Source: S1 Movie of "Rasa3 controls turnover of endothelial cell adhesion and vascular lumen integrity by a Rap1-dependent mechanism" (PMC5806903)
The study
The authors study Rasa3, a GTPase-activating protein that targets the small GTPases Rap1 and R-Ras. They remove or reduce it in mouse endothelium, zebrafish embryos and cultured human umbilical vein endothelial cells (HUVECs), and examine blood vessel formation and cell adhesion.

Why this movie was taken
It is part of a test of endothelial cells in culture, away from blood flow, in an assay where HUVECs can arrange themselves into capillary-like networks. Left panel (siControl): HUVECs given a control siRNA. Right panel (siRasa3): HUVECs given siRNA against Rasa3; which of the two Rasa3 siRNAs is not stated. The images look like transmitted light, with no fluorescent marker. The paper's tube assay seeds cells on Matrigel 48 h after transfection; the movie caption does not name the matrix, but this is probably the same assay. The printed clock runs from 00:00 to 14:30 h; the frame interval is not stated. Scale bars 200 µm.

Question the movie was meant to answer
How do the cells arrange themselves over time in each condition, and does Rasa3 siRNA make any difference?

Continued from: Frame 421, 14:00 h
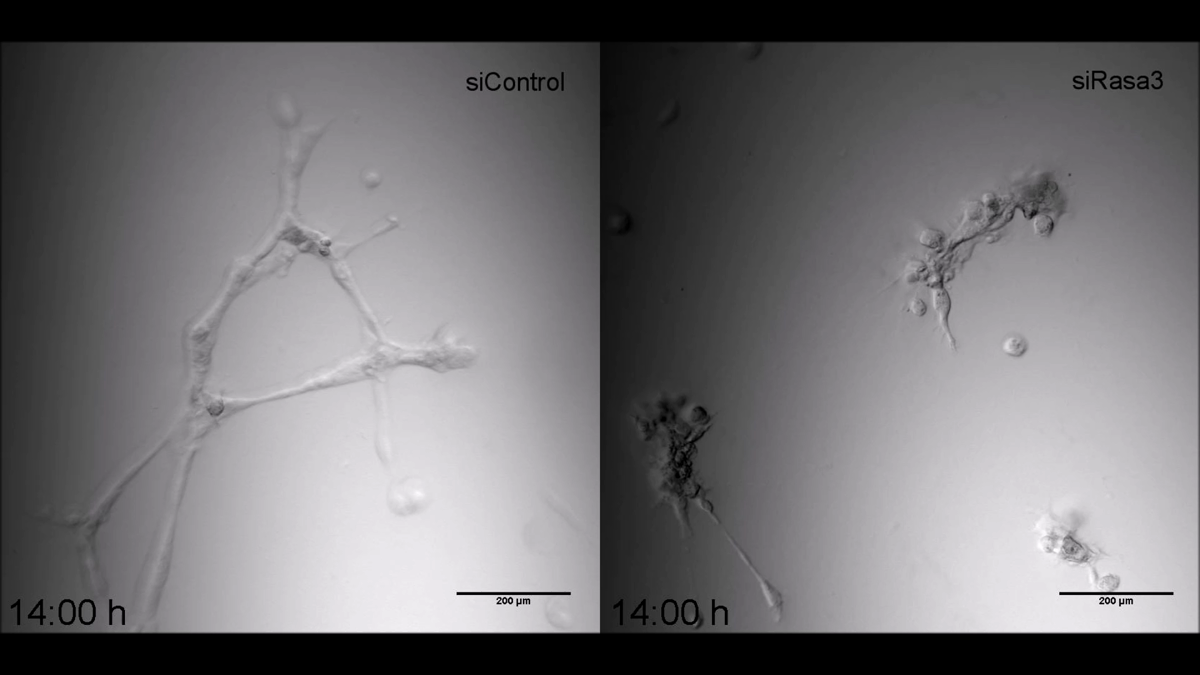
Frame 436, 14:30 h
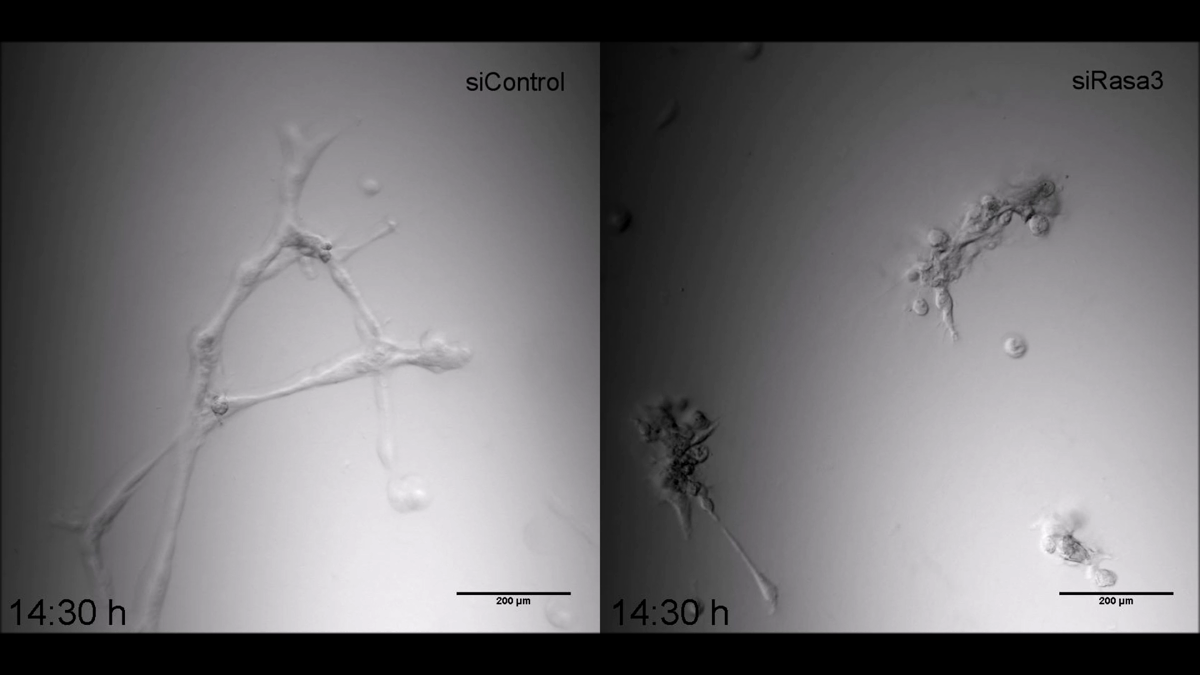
HUVECs in both conditions end the movie still under tension, but only control cells have arranged it around a closed mesh. In siControl, the polygon keeps all three corners and barely moves, suggesting that pull is close to balanced across its junctions. Its free ends are livelier: the top arm withdraws by roughly 30 µm while one of its two tips sends out a finer process, and the outer node at lower left pulls in its outward spike. The side sprout keeps its end cell, and the downward process still appears to meet the round cell.

siRasa3 cells remain in three separate clumps. The elongated cell and the tethered cell shorten slightly, while a nearby round cell stays unrecruited.

Overall, siRasa3 cells attach, extend, cohere and contract, but do not close a mesh. Overactive Rap1/R-Ras that slows adhesion turnover could explain this; one field each cannot exclude local spacing.

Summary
HUVECs organise by attaching to the gel, extending processes, joining neighbours and pulling, probably by actin protrusion, actomyosin contraction and cadherin contacts. On Matrigel, HUVECs are known to drag gel and cells together into cords around cell-free holes (PMC6834294). At 00:00 both conditions are mostly round, separate cells at similar density. By 01:30 both have short cords, and by 05:00 both have longer chains. Control cells barely enclose a polygon at 05:00, after one side parts and is bridged again, and all its sides are cords by 06:00. It then loses about two-thirds of its area by 14:30 without opening, as cells gather at its corners. Control arms outside it detach and recoil, while others reconnect or sprout.

siRasa3 cells also spread, bridge and straighten an arc by 08:00, but no visible mesh closes. A fine thread joins the left group to the arc from 07:00, never thickens, and is lost from view by 14:00. The arc shortens from roughly 590 to 290 µm, its elongated end cell retreats, and the lower and left groups compact. By 14:30 three separate clumps remain. Sustained Rap1/R-Ras signalling that slows adhesion turnover is a plausible cause. Neither was imaged here, although the authors' S2 caption reports larger, longer-lived focal adhesions in migrating siRasa3 HUVECs.

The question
Partly answered. Control cells assemble chains, close a polygon and keep it connected under tension (05:00, 06:00, 12:30, 14:30). siRasa3 cells start with similar steps, including a long contact between groups, but their open arc and cords collapse into clumps (08:00 to 14:30). The movie therefore shows a clear difference between these two fields, mainly in strengthening contacts, closing and maintaining a network rather than in attaching, extending or first contact. Whether Rasa3 loss caused it is less certain: there is one field each, one unspecified siRNA, no visible knockdown, and local spacing differs. Replicate fields, both siRNAs and rescue would be needed; the movie cannot show the mechanism.

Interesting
1. Both networks contract strongly, but the closed control loop survives while siRasa3's open arc bunches. Closure itself may balance tension, so clumping could follow from failed closure. Alternatively, contractility may be higher, since long, narrow cell clusters on Matrigel can break and retract (PMC6834294). Moderate confidence. Laser-cut one side of control loops, and seed both conditions on identical micropatterned rings.

2. Thin contacts have different fates. Control threads on the polygon's outer side (05:00) and flank (07:00) thicken into cords, whereas the siRasa3 thread (07:00 to about 13:30) does not. An elongated siRasa3 cell also points into the gap, comes within about 90 µm of the lower cluster at 07:30, then retreats. However, a control arm that loses its thread recoils by roughly 140 µm (08:00 to 09:30), so lack of a partner may be enough. Low confidence. Image paxillin turnover and traction, and place targets at set distances; test whether lowering Rap1 or R-Ras restores contact.

3. Rounded cells perch on siRasa3 cords, and one nearby cell stays round to 14:30, moving little. They may be dying, or unable to spread. The rounding is clear but its cause is not, and controls also have round cells, including one that rounds up at 12:00. Use viability dyes, integrin activation staining and counts across many fields.

